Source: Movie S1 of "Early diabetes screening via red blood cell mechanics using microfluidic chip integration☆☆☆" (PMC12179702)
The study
The authors build a PDMS chip with symmetrical hyperbolic (funnel-shaped) channels and pneumatic membrane valves, use it to apply repeated reversing flow to human red blood cells from healthy volunteers, and follow the cells' shape and integrity.

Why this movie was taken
It is part of the basic description of how the chip drives cells. Valves on the two sides of the channel are opened and closed in turn, in S1 one valve per side, displacing about 5 nL (in S2 three per side, 15 nL). Transmitted-light view, single panel, no fluorescent marker. The two curved dark lines are the channel walls, meeting at the narrow constriction; the cells are diluted in saline. The outlined "6" is not explained. The printed clock runs from 0.000 to 0.038 s. Scale bar length not stated.

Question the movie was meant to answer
How do the cells in the funnel move when the valves are operated, and do any go through the constriction?

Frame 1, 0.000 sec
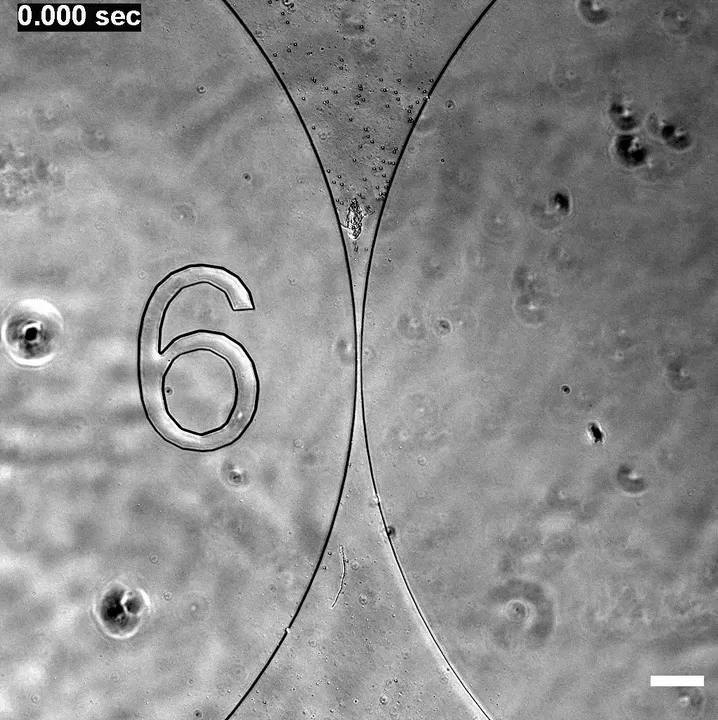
Human red cells are about to be driven by flow toward a constriction, where their ability to stretch without breaking matters. A red cell has no nucleus. Its lipid membrane is tied to a spectrin-actin skeleton around a haemoglobin-rich interior, and its surplus membrane area lets it elongate, then recover, as it does in capillaries. In a hyperbolic funnel the fluid speeds up as the walls converge, so a cell's leading end is pulled ahead of its trailing end. Reversing the flow with the valves repeats that load, which tests the skeleton, the membrane and the interior's viscosity; in other work, diabetic red cells are often stiffer, partly through protein glycation.

At time zero the cells are distributed very unevenly. Many small, mostly separate bodies, probably red cells made visible by their refractive index, occupy the upper funnel, whereas the lower one holds far fewer distinct ones. An irregular mass, perhaps aggregated cells or debris, fills much of the channel above the neck and may obstruct passage, though a few cell-sized bodies lie just beyond it. None is evident in the narrowest part. At this magnification cell shape is barely resolved, so deformation cannot be judged, and one frame cannot show whether the cells are already moving.

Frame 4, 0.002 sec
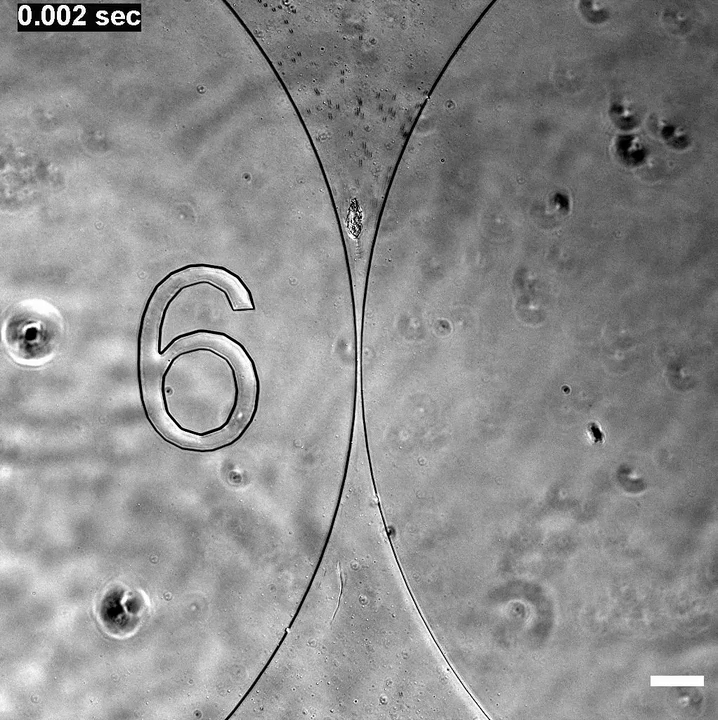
A forward stroke has begun, and saline is carrying the red cells toward the neck; whether earlier strokes preceded the recording cannot be seen yet. They sit as near-round dots at zero; by 0.001 s those closest to the neck streak along the channel, and by 0.002 s the higher ones do too, so the flow is still accelerating. Streaks are longest where the walls converge, as expected when the same volume must pass a narrower section. This is motion blur, so it does not show that the cells stretch.

The cells that bordered the irregular mass have left that zone, leaving it sparse, and a thread in the lower funnel shifts away from the neck, twice as far in the second millisecond as in the first. Very faint lengthwise streaks at the far end of the neck by 0.002 s suggest that the first cells have already come through, although no individual crossing is resolved. The mass stays lodged while its side projections are lost or folded downstream, with a streak now trailing below; it therefore narrows the path without blocking flow, weakening my earlier suspicion of obstruction.

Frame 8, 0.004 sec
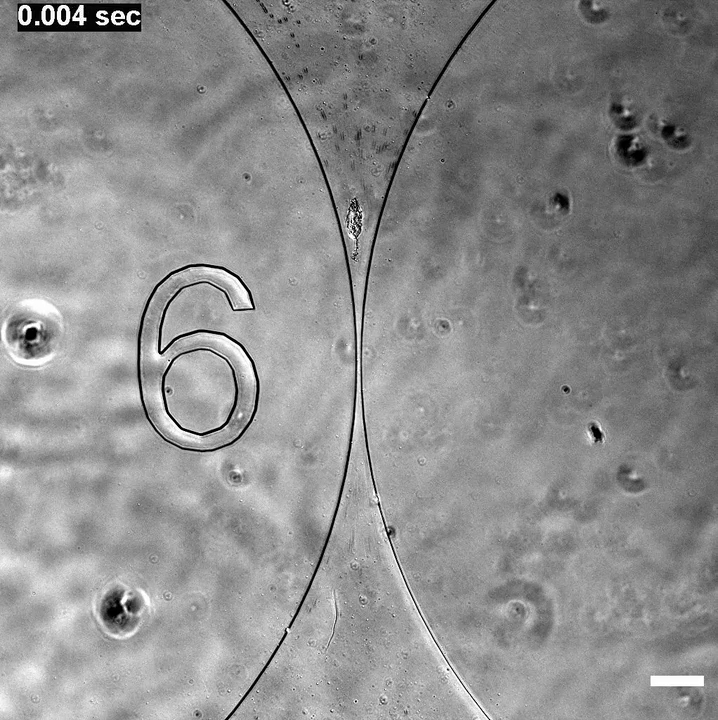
The forward stroke continues without reversal, and the cells show the flow pattern a hyperbolic funnel should impose. A group beside one wall covers more distance in the second half of the interval than in the first as it nears the neck. The thread beyond the neck keeps its pace, even gaining slightly, although the channel there widens, so the flow itself is still rising. Each approaching cell's leading end should thus be pulled ahead, and past the neck the gradient reverses and should help it shorten, though blur still hides cell shape.

The lengthwise streaks just beyond the neck become plainer from 0.003 s, probably cells emerging at high speed. This strengthens the case for passage, although no single cell can be followed through.

The lodged mass holds its place. The blurred streak below it has sharpened into a thin stalk with a small clump at its end, probably its own soft material drawn out by drag until taut, and not passing cells.

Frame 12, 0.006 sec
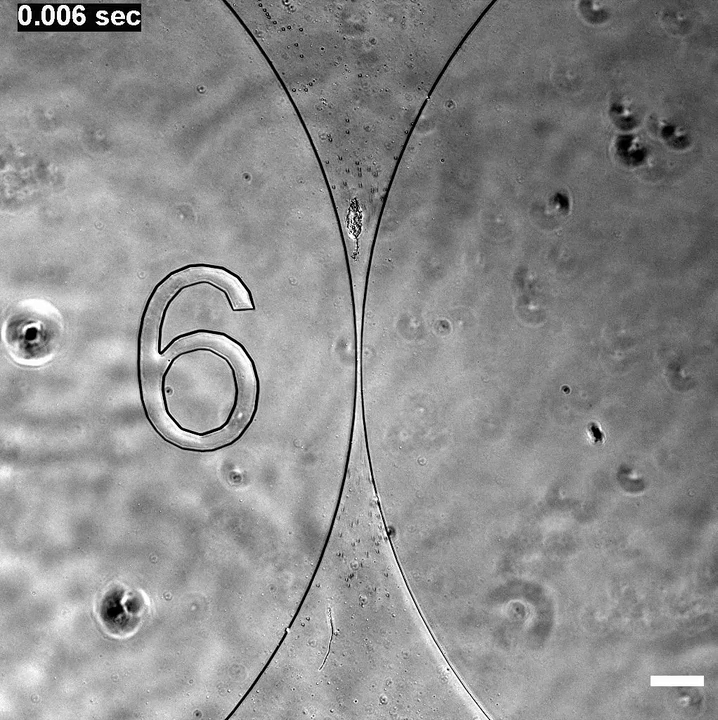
The forward stroke is stopping, and abruptly: the flow was near its strongest until about 0.005 s and has almost ceased by 0.006 s. The valves have probably been switched, because a membrane merely running out of volume would be expected to slow more gradually. In both funnels the cells' streaks shrink to short dashes or separate dots by 0.006 s, and the thread advances only about a third as far after 0.005 s as before it. The cells just above the lodged mass still streak slightly, so flow continues there without reversal.

Slowing also reveals about twenty discrete, cell-sized bodies between the neck and the thread, where only faint streaks showed before, while the number distinguishable above the mass has fallen from about 50 to under 30. Red cells have therefore almost certainly crossed the constriction, though no transit was caught. They look compact, with no obvious fragments, but this magnification cannot exclude subtle damage or residual elongation. In other work, the fast elastic part of recovery takes about a tenth of a second [PMC13303521], yet cells leaving a hyperbolic constriction regain a near-circular outline in the widening channel [PMC6843121], so recovery within milliseconds would probably rely on compression by the flow.

The mass and its stalk keep their place and shape.

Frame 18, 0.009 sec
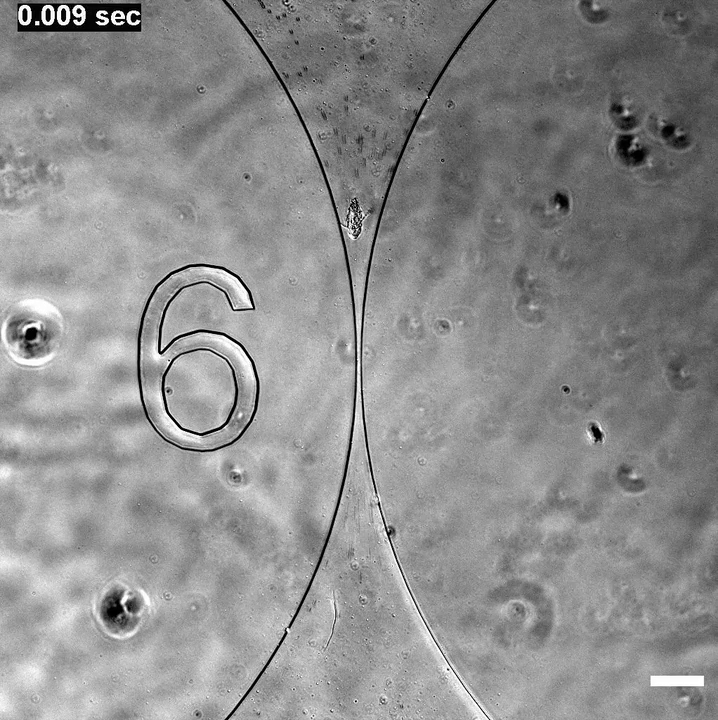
The flow has reversed: the opposite valve is probably pushing now, although recoil of the first membrane could contribute. Near 0.007 s the cells are close to their turning point, and by 0.008 s those above the lodged mass streak away from the neck while the thread beyond it backs toward the neck. Small cells in saline have little inertia, so they turn with the fluid.

The cells that had gathered beyond the neck have largely left that region, where faint lengthwise streaks now run. They are probably being drawn back for a second passage, again without a resolved transit. Each funnel's role has swapped: cells approaching from below should now be stretched, and those moving into the widening upper funnel compressed lengthwise, though blur hides their shape.

The mass stays anchored. Its stalk buckles and disappears, then side projections reappear by 0.009 s, so the earlier projections were probably folded downstream rather than lost.

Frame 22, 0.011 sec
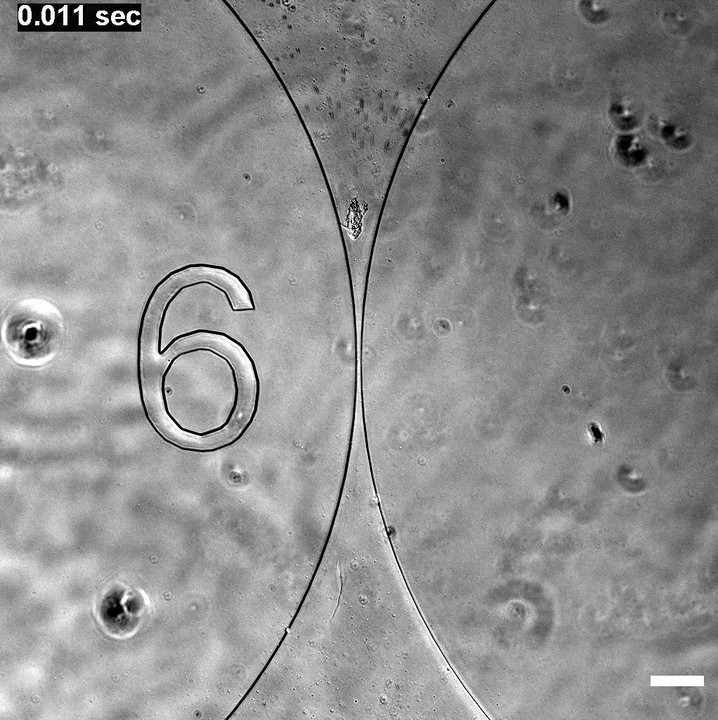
The return stroke continues, carrying the red cells in the upper funnel farther from the neck without a second reversal. A dark group beside one wall covers slightly less distance in the second half of the interval than in the first, as expected where the channel widens. Each departing cell's front should therefore move more slowly than its rear, which compresses it lengthwise, although blur still hides its shape. The thread beyond the neck keeps approaching it, confirming that both funnels share one flow.

The faint streaks just below the neck have largely faded, while weak streaks and blurred bodies appear around and above the lodged mass. These are probably cells re-emerging after a second passage, but no individual transit is seen.

The mass holds its position. Its free projection folds away from the neck, following the drag, whereas the one reaching the opposite wall barely moves and may help tether it.

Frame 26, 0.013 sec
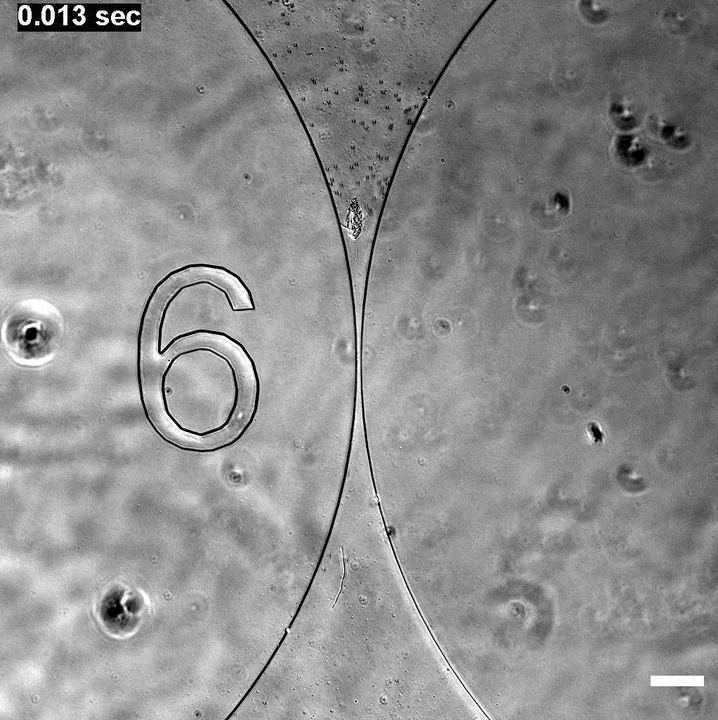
The return stroke stops as sharply as the forward stroke did at about 0.006 s, probably because the valves have switched again. The red cells' streaks in the upper funnel shorten at 0.012 s and become mostly separate dots by 0.013 s. The thread beyond the neck advances at nearly full pace until 0.012 s, then shows no net movement, so both funnels stop together and the turning point falls between 0.012 and 0.013 s.

Slowing uncovers many discrete, compact cells just above the lodged mass, where only faint blur showed before. The number distinguishable in the upper funnel is back to about 46, from about 25 at the last pause, and almost none remain just below the neck. This strongly supports cells having come back through the neck, though no transit is resolved. They show no obvious fragmentation, but their size on screen hides mild stretching or membrane damage.

Cells nearest the mass still streak slightly, as expected where the channel is narrow. The mass's free projection, folded upward until 0.012 s, blurs and swings aside at 0.013 s; drag there may be starting to reverse, although elastic recoil could do the same.

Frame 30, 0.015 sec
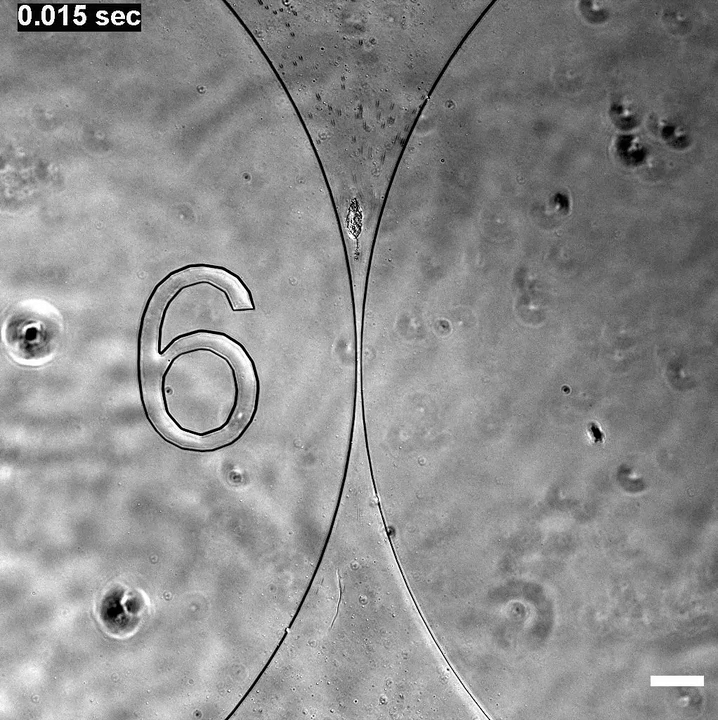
The flow has reversed again and a second forward stroke is driving the red cells back toward the neck. The thread beyond the neck moves away from it, more than one and a half times as far after 0.014 s as before, and cells in the upper funnel change from dots to streaks, so the flow is accelerating. With turning points between 0.006 and 0.007 s and between 0.012 and 0.013 s, one full load cycle lasts roughly 12 to 13 ms, far shorter than a red cell's elastic recovery time. Any stretch left from one pass could therefore carry into the next unless the flow itself undoes it.

The cells crowded just above the lodged mass clear from there by 0.015 s, probably into the constriction for a third passage. Faint lengthwise streaks just below the neck from 0.014 s are probably the first of them emerging, only about 2 ms after the turn, though no crossing is resolved.

The mass stays put while its stalk and end clump re-form, supporting drawn-out soft material rather than passing cells. Its wall-reaching projection is no longer visible by 0.015 s, which weakens my suggestion that this projection tethers it.

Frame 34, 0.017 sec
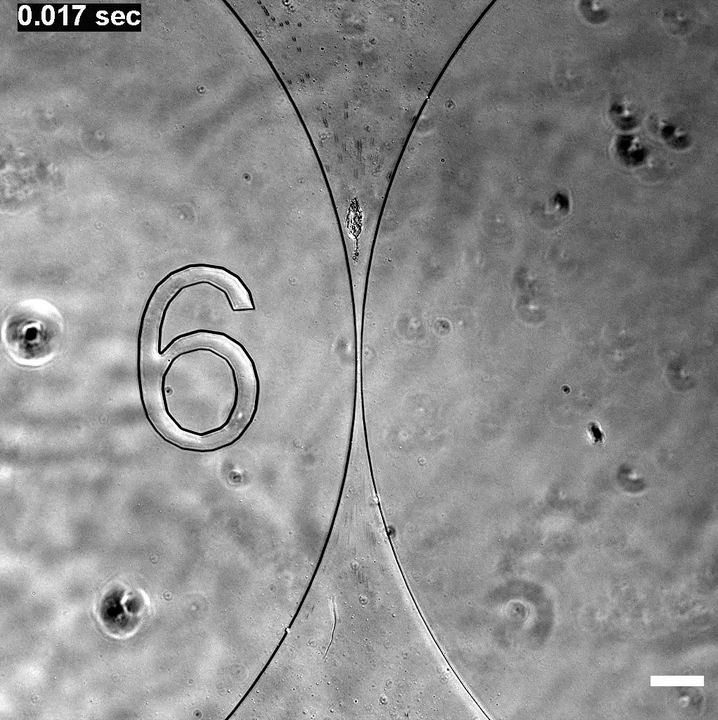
The second forward stroke continues at a fairly steady pace, and more red cells are probably emerging from their third passage. By 0.017 s the faint lengthwise streaks below the neck have multiplied, with shorter, darker ones farther down toward the thread, so cells slow as the channel widens. They follow the clearing of the cells crowded above the lodged mass, although no individual crossing is resolved. The first streaks came about 2 ms after the turning point, much as in the first stroke, so the valves appear to deliver a repeatable load.

Another group in the upper funnel closes on the mass, with its longest streaks where the walls converge. These cells should be entering stronger stretching while the emerging ones are compressed lengthwise, so neighbours experience opposite loads at the same moment. Blur still hides their shape.

The mass and its stalk hold; only the end clump shifts slightly, as soft material fluttering in the flow would. The wall-reaching projection stays out of view without the mass moving, further weakening its role as a tether.

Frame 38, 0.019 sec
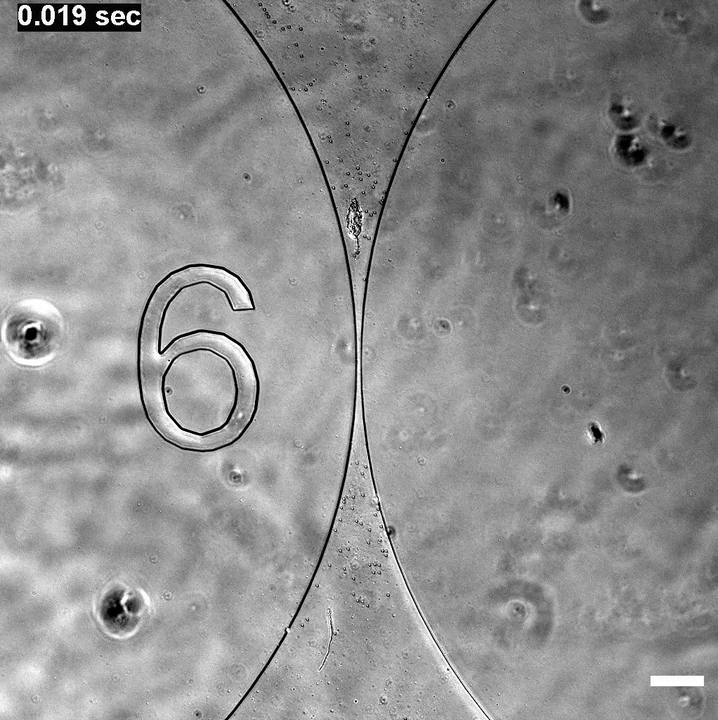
The second forward stroke has stopped, leaving the red cells almost at rest, probably because the valves have switched once more. The thread beyond the neck advances only about a quarter as far after 0.018 s as before it, and by 0.019 s even cells beside the lodged mass have sharpened from streaks to dots. This stop, with the one between 0.006 and 0.007 s, again puts the load cycle at 12 to 13 ms, and the thread has covered nearly the same distance in both forward strokes, so the load is repeatable.

More than twenty discrete cells now lie between the neck and the thread, replacing streaks, while the number above the mass has fallen by about as many since the last pause. This strongly supports the third passage, although no transit is resolved. Others have halted around the mass and its stalk before reaching the neck, so neighbours probably accumulate different numbers of passages, depending on where they start.

Cells on both sides look compact, without obvious fragments, though mild stretch or membrane damage remains below resolution. The stalk still points toward the neck, so drag on it has not visibly reversed.

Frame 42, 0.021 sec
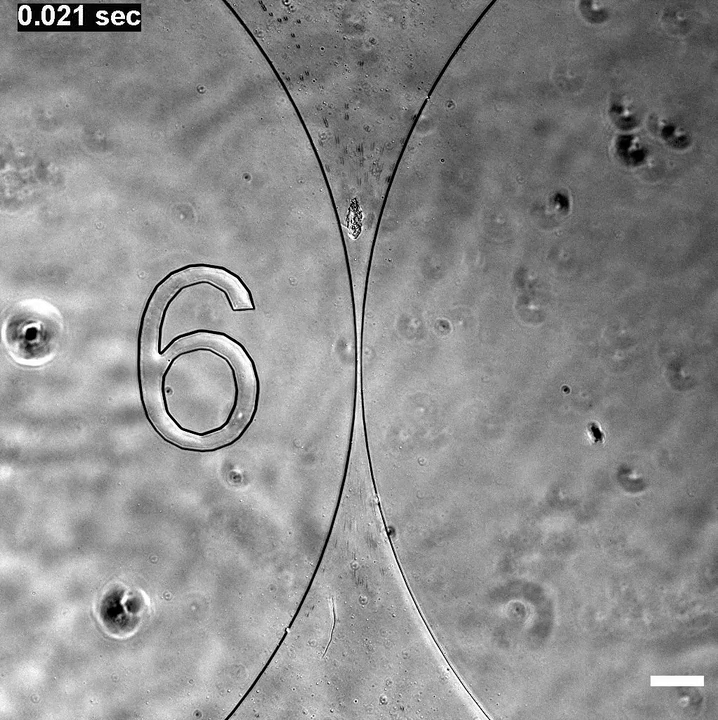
The second return stroke has begun, probably driven by the opposite valve, and the red cells are already moving away from their last stopping points. By 0.020 s the cells above the lodged mass streak, and by 0.021 s that group lies farther from the neck, while the thread in the lower funnel backs toward it, about twice as far in the second millisecond as in the first. The flow thus turned at about 0.019 s and is gathering speed.

Cells below the neck blur into streaks and thin out closest to it. They are probably entering a fourth passage, though no transit or emergence is resolved. Cells that had halted beside the mass are swept back without having reached the neck on that stroke, supporting unequal load histories.

The mass stays lodged while its stalk collapses by 0.020 s. A thin projection toward one wall is visible again by 0.021 s, so its earlier absence probably reflected refolding, and the stalk may be the same soft strands swept downstream.

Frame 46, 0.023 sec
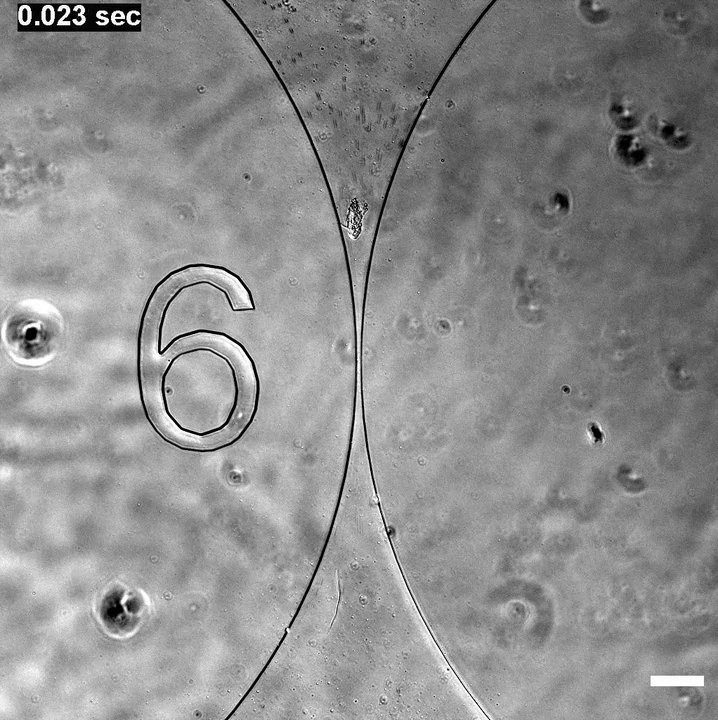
The second return stroke is still gathering speed, repeating the first: the red cells above the lodged mass move farther from the neck while the thread below it keeps backing toward it, nearly half as far again after 0.022 s as before. As the walls diverge, the upper group fans out sideways. This is the flow pattern that should shorten each cell lengthwise and pull it wider across the channel, although streaking still hides cell shape.

The streaks below the neck have almost vanished by 0.023 s. Faint ones appear between the neck and the mass from 0.022 s, and blurred ones just above the mass by 0.023 s. Cells are probably re-emerging from a fourth passage about 3 ms after the turn, but no transit is resolved.

The mass stays lodged. Its free projection reappears by 0.022 s, pointing away from the neck, while the stalk stays absent. This supports soft strands that are swept to whichever end is downstream.

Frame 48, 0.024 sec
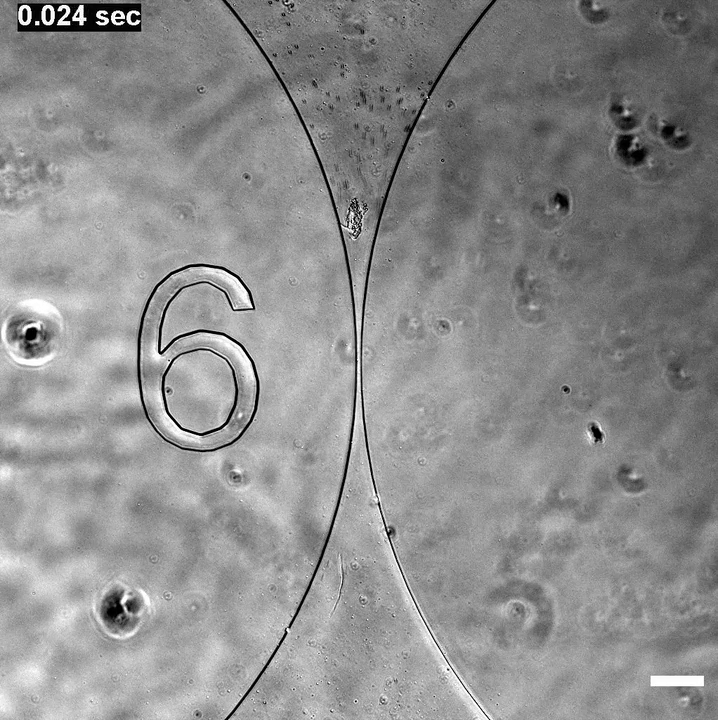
The second return stroke has been near its strongest and only now begins to slow. Over this millisecond the red cells in the upper funnel travel about as far as in the one before, and the thread beyond the neck takes its longest step of the stroke, yet by 0.024 s the cells' long streaks have shortened to briefer dashes. This resembles the sudden stop after about 0.012 s, one cycle earlier, and probably again marks the valves switching.

New, darker streaks crowd around and just above the lodged mass, which was almost clear at 0.023 s. With flow directed away from the neck, these cells most likely came through it, which strengthens the case for a fourth passage, though no transit is resolved.

Many cells now appear as two parallel dashes, probably the refracting edges of each cell drawn out by motion, so they do not measure stretch.

The mass, its free projection and the strand reaching the wall hold their positions, so drag there has not visibly reversed.

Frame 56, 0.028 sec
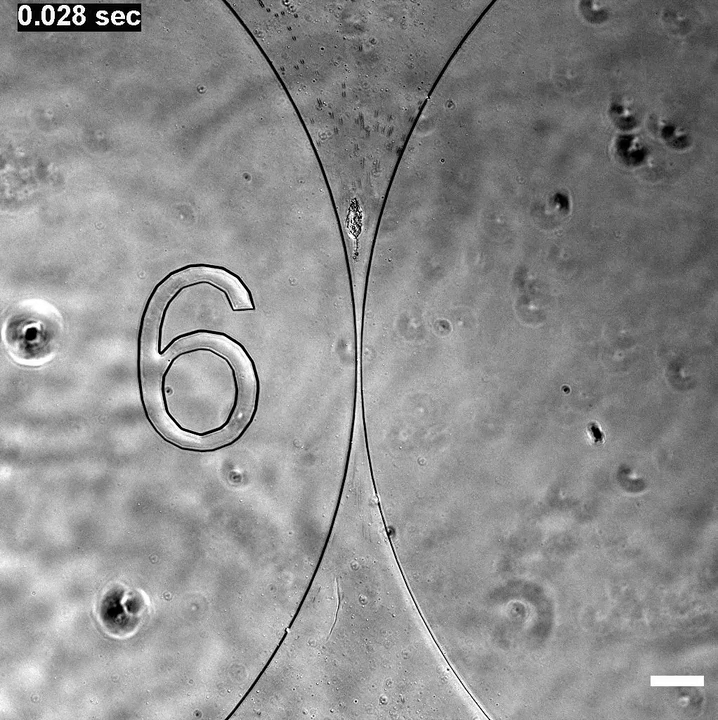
The second return stroke has ended and a third forward stroke is sending the red cells back toward the neck, probably as the first valve pushes again. Cells in the upper funnel are nearly at rest as compact dots at 0.025 s, then draw out into progressively longer streaks by 0.028 s, while the thread beyond the neck backs away from it. This turn, 12 to 13 ms after the last one at this end, supports a regular load cycle.

At the pause, a few cell-sized bodies lie between the lodged mass and the neck, still slightly streaked, which adds to the evidence for passage. About 50 bodies can again be distinguished above the mass, as at time zero, and those near it look rounded, without obvious fragments, so no gross damage or loss has accumulated. Many then move back past the mass into a probable fifth passage. A faint streak below the neck at 0.027 s and several darker ones by 0.028 s are probably the first to emerge, about 2 ms after the turn.

The mass stays lodged. Its free projection disappears by 0.026 s and the wall-reaching one by 0.027 s, as the stalk blurs into view and then tightens, supporting the same soft strands being swept downstream.

